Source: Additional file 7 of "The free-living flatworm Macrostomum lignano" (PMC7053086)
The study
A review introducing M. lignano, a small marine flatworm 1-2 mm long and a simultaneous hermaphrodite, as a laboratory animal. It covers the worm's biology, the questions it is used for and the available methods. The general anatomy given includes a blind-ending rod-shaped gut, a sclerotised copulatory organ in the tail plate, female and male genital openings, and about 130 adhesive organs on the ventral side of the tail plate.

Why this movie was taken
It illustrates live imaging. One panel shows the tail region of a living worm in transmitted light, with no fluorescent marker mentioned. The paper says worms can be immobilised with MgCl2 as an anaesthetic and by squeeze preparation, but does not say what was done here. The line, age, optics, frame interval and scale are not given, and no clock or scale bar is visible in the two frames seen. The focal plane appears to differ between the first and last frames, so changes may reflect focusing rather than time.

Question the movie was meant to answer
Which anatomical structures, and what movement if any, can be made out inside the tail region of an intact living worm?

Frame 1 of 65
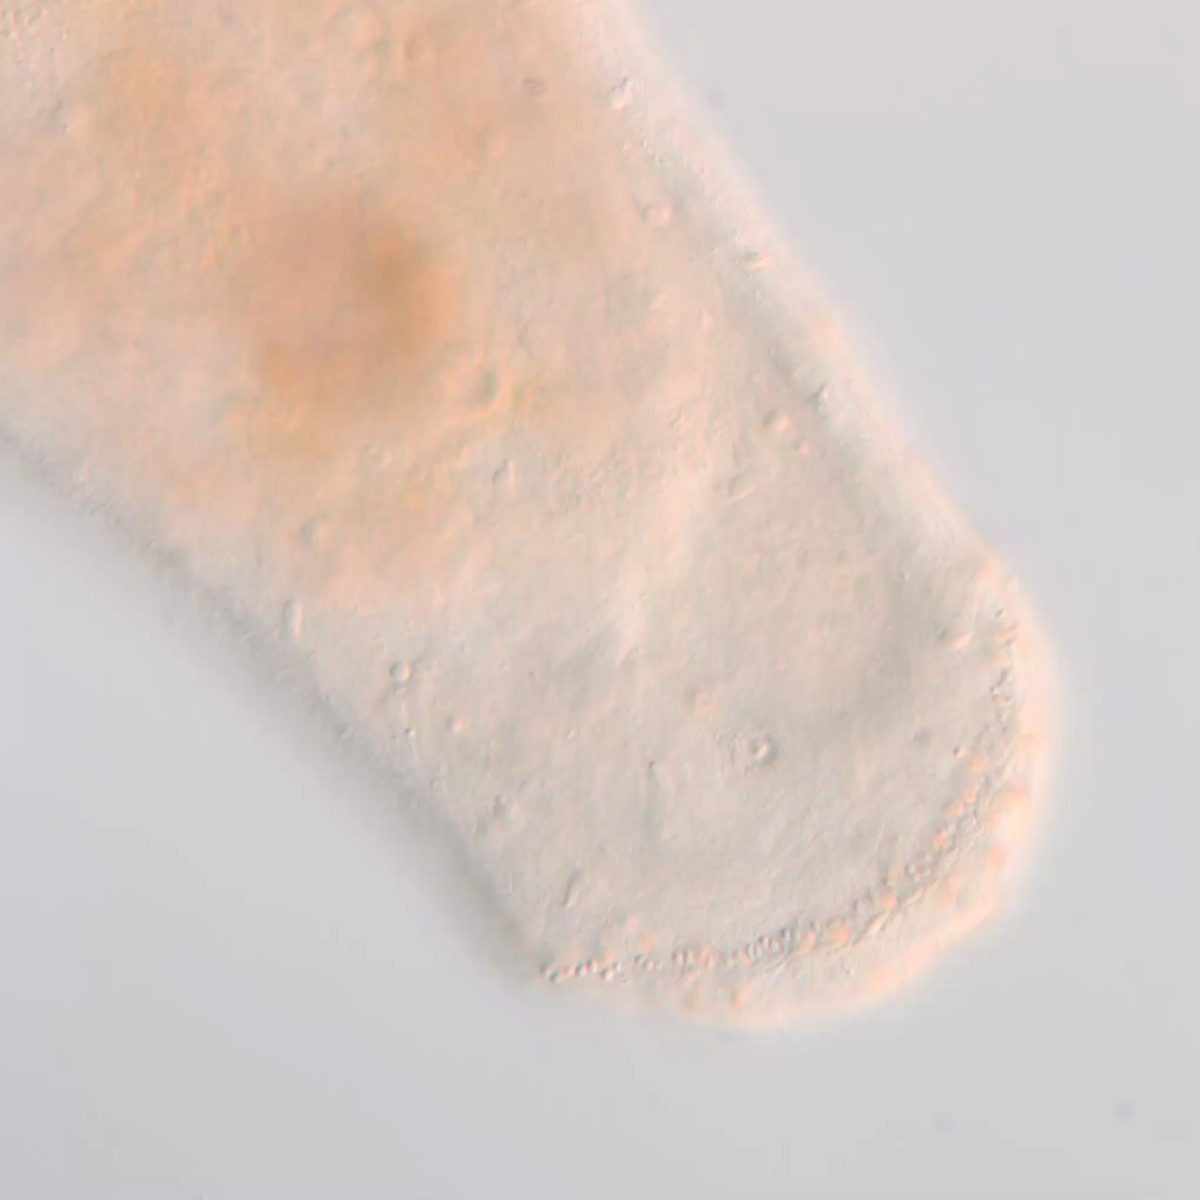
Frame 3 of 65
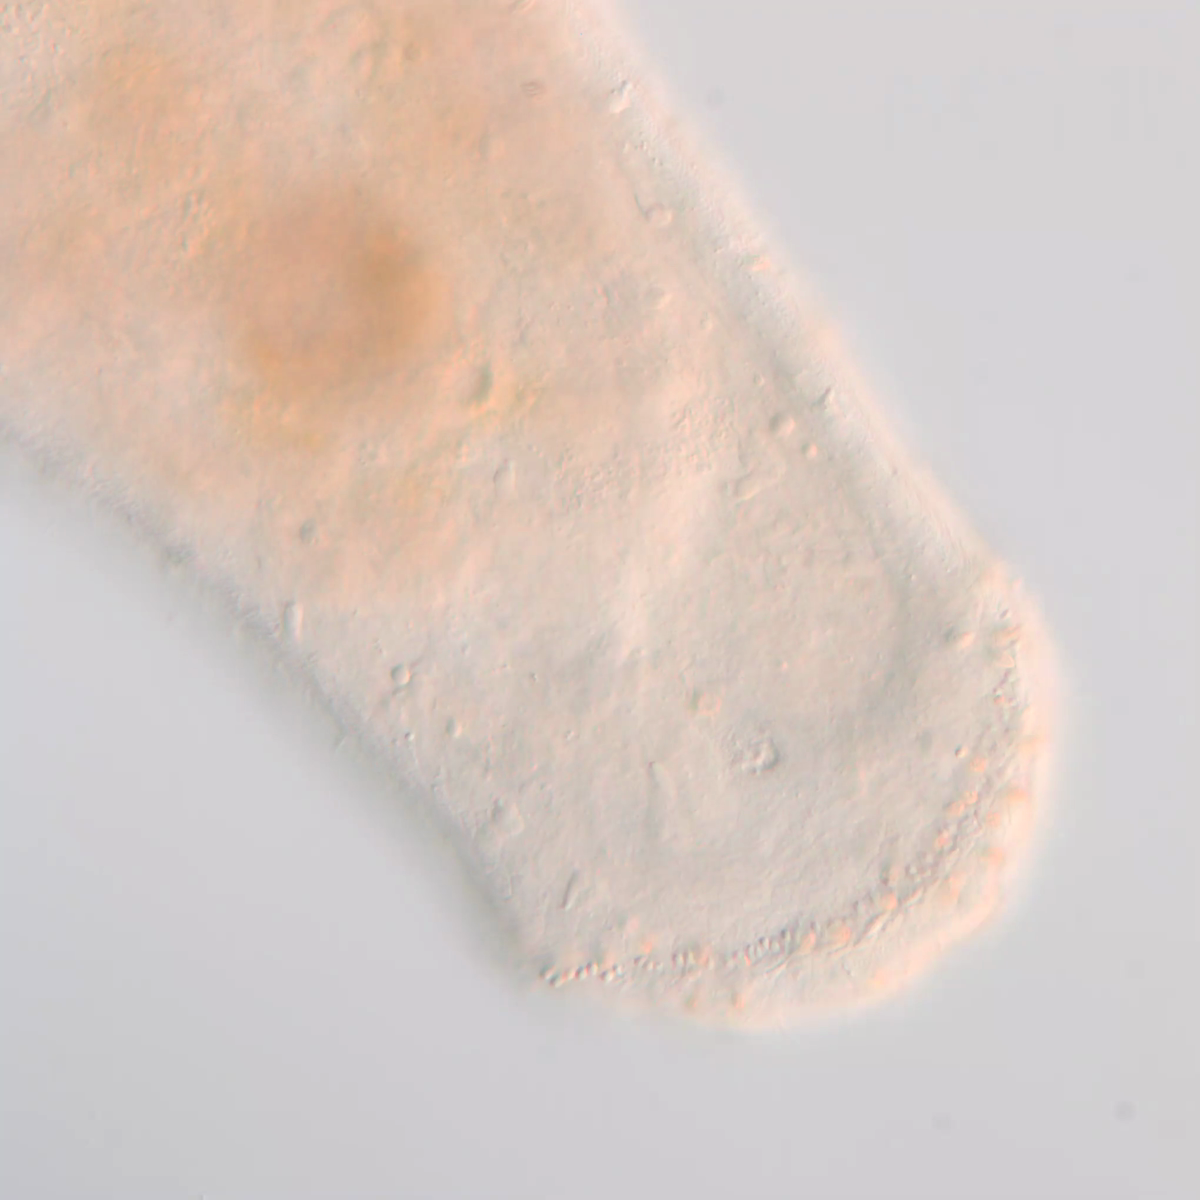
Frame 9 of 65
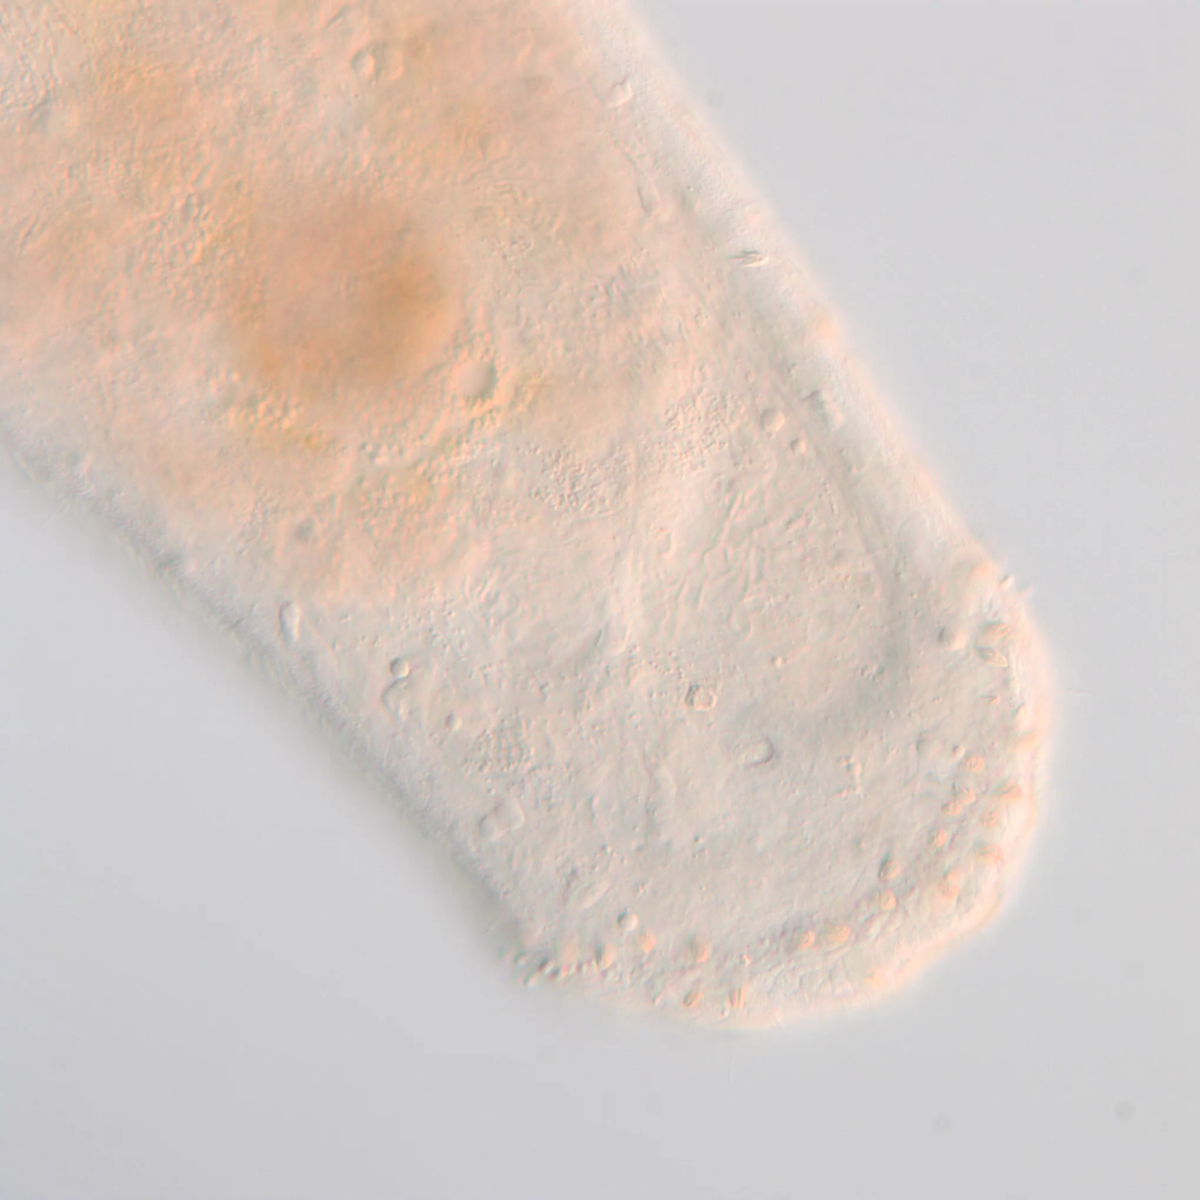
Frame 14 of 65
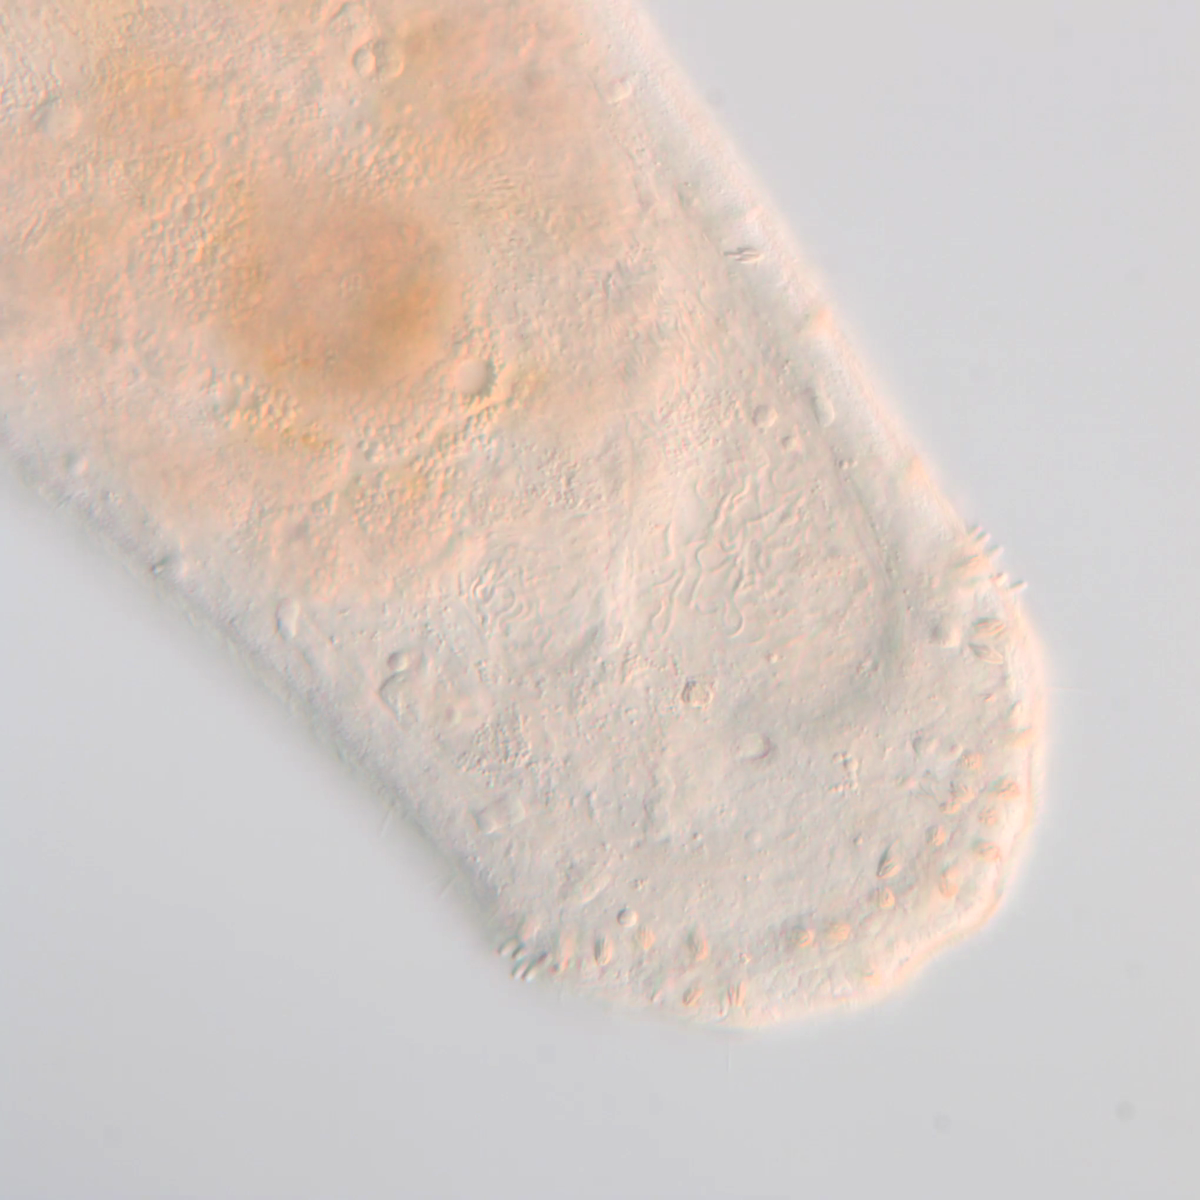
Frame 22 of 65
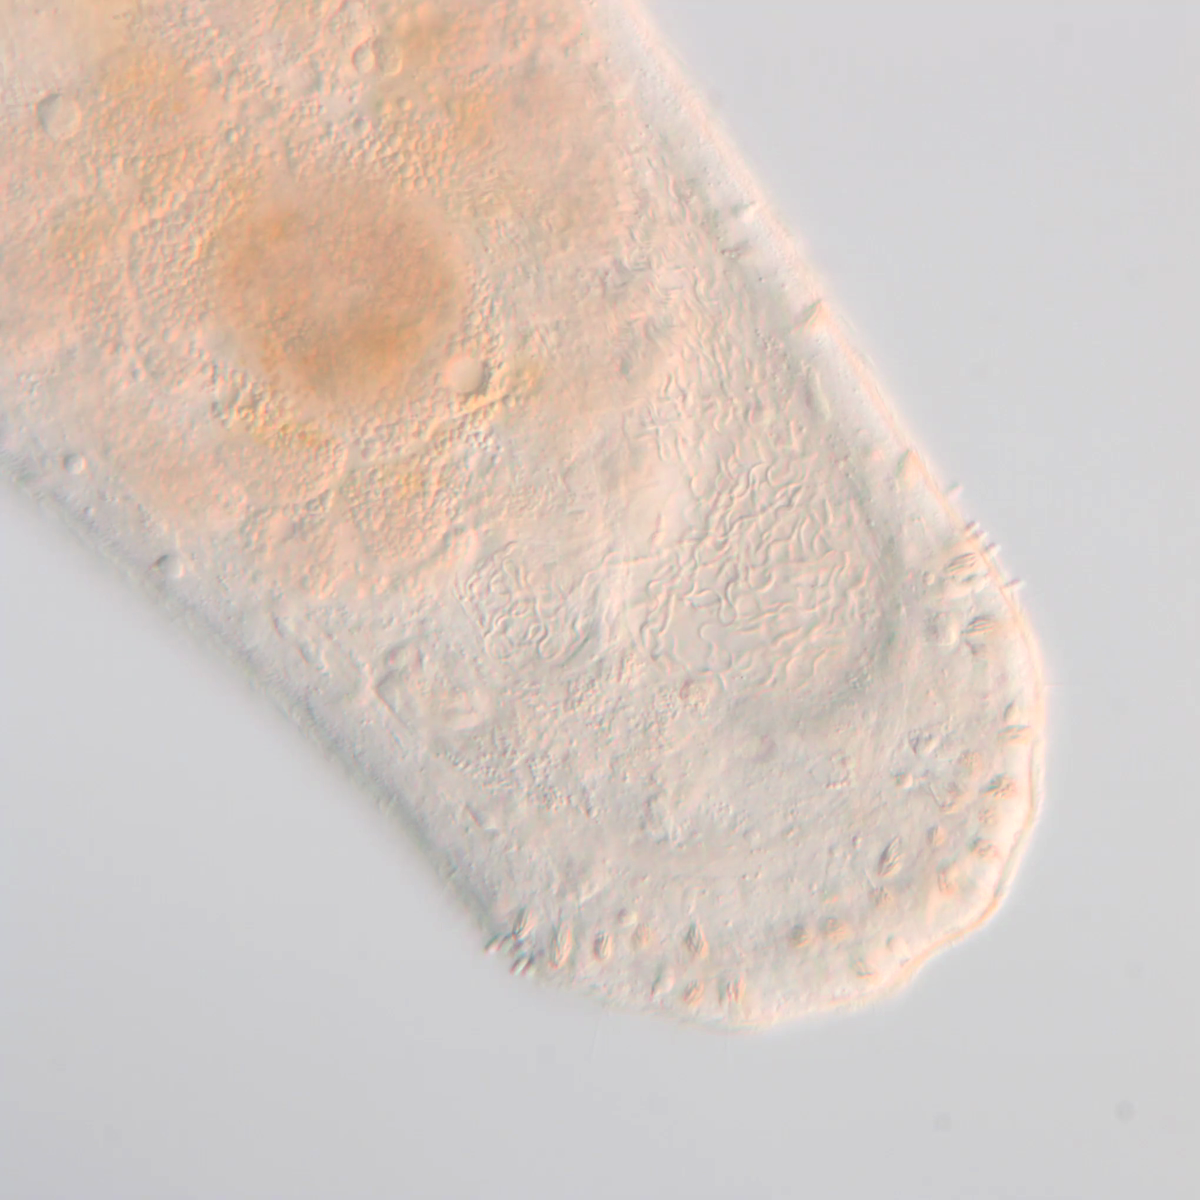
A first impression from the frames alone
Dense mass rotates steadily in one direction inside non-rotating gut tissue. Seen: the dark sector starts on one side of the mass, passes through the tail-facing side and ends nearly opposite its start, about two thirds of a turn at roughly 4 degrees per frame. It never visibly reverses. The granular lobes and the droplet beside it do not turn. From frame 46, angular and arched contours inside the core keep their relation to each other while turning, which a focus sweep through a fixed object would not readily give. Known: macrostomid gut linings carry cilia. Inference: a free food bolus is spun in the gut lumen. Because the turning is about an axis near the line of sight, the drive must be unbalanced around the mass. The background does not mention gut mixing by rotation.

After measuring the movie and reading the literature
Food ball spins inside a living worm's gut
In one worm, a ball of food inside the gut turns steadily clockwise as one piece, about two thirds to three quarters of a turn, while the gut around it does not turn, and the movie's own caption already mentions rotating food.

The movie focuses through the tail of one living Macrostomum lignano. Ahead of the sperm-filled vesicle lies a round brown mass in the granular gut. The first reader said it turns one way while the gut around it does not. For this one mass that is right.

First, what cannot be tested: what drives the spin. No beating cilia are resolved, focus is not held, there is no clock, and no other worm can be measured.

Fine texture inside the mass turns clockwise on screen in 64 of 64 intervals, median 3.9 degrees per frame, about 246 degrees in all. Eight equal discs placed elsewhere in the body add up to between -2.0 and +0.4 degrees each, and 508 of their 512 intervals stay below 1 degree. The method recovered an artificial 4 degree turn within 0.08 degrees. The dark pigment sector independently moves about 268 degrees. Angular speed is nearly equal from about 25 to 115 pixels from the centre and falls to zero outside the mass, so it turns as a solid ball.

Some measurements qualify this. Frames 1-12 read slower, 2.3-3.6 degrees, because the mass is out of focus, so a steady rate is shown only from about frame 13. The worm sways near frames 24 and 47; apparent speed reaches about 5 and dips to about 3.3 there, and four control intervals exceed 1 degree. The last interval is double, perhaps a dropped frame. The innermost zone reads slightly low.

A focus sweep through a fixed object cannot explain this, since control discs swept through the same planes do not turn. Body movement is not a good driver either: the rate is unrelated to tissue displacement (rank correlation 0.01).

The best explanation is a free food ball in the gut lumen. That identity comes from the authors. Cilia on the gut wall are the likely motor, by inference: a Microstomum species is described with a ciliated intestine, and the turning never reverses. Small gut-wall contractions were not measured. The first reader's idea that the drive must be unbalanced is not needed; cilia beating in one tangential sense all round would do.

The observation is not new. The legend of Additional file 7 names 'some rotating food particles inside of the lumen of the gut'. Figures 2, 3, 4 and the graphical figure show no gut motion. Four other movies were opened and cannot resolve it. What remains beyond the paper is a rate per frame and a solid-body profile from one worm.

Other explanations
(a) Focus sweep through a fixed structure: 0.01. Focus does change, but pigment and texture turn together at about 4 deg/frame across planes, with a solid-body profile, and control discs swept through the same planes do not turn. A fixed-focus recording is not available. (b) Whole-body or stage rotation: excluded by eight control discs, sums -2.0 to +0.4 deg against 246 deg. (c) Muscular churning of the gut: 0.1. No reversal in 64 intervals and no correlation with tissue displacement, but small gut-wall contractions were not measured separately. (d) Movement of an ingested living organism: 0.04; not excluded. (e) Egg or embryo rather than food: 0.02; the authors call it food and its contents are irregular and brown. (f) Squeezing may round the lumen and make the spin easier to see; mounting is not stated, so not testable.

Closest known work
Nearest: PMC7053086 (opened), the source paper, whose legend names the same event in the same movie. Left as new: only a number (about 4 deg/frame), one-way direction and the solid-body profile, in one worm. PMC6481776 (opened in passages): a Microstomum species with a ciliated intestine often holding food remnants; same likely motor, different genus, no rotation in the passages read. Passages or keyword searches only, with nothing on gut rotation found: PMC2717932, PMC12732829 (no match), PMC10024726 (no match), PMC10478486, PMC4344609. Cilia-turned gut contents in other small invertebrates, such as bivalve stomachs, are textbook knowledge recalled, not tested; searches found nothing relevant.

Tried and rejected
Focus artefact, body rotation and measurement bias were tested and rejected. Body movement driving the spin was tested and not supported (rho 0.01). Reading the rim bars as cilia was not accepted. Repeat in other movies was tried by eye and is not testable. Tests that cannot be run here: fixed focus, timestamps, cilia imaging, fed versus starved worms. The first script failed on an import.

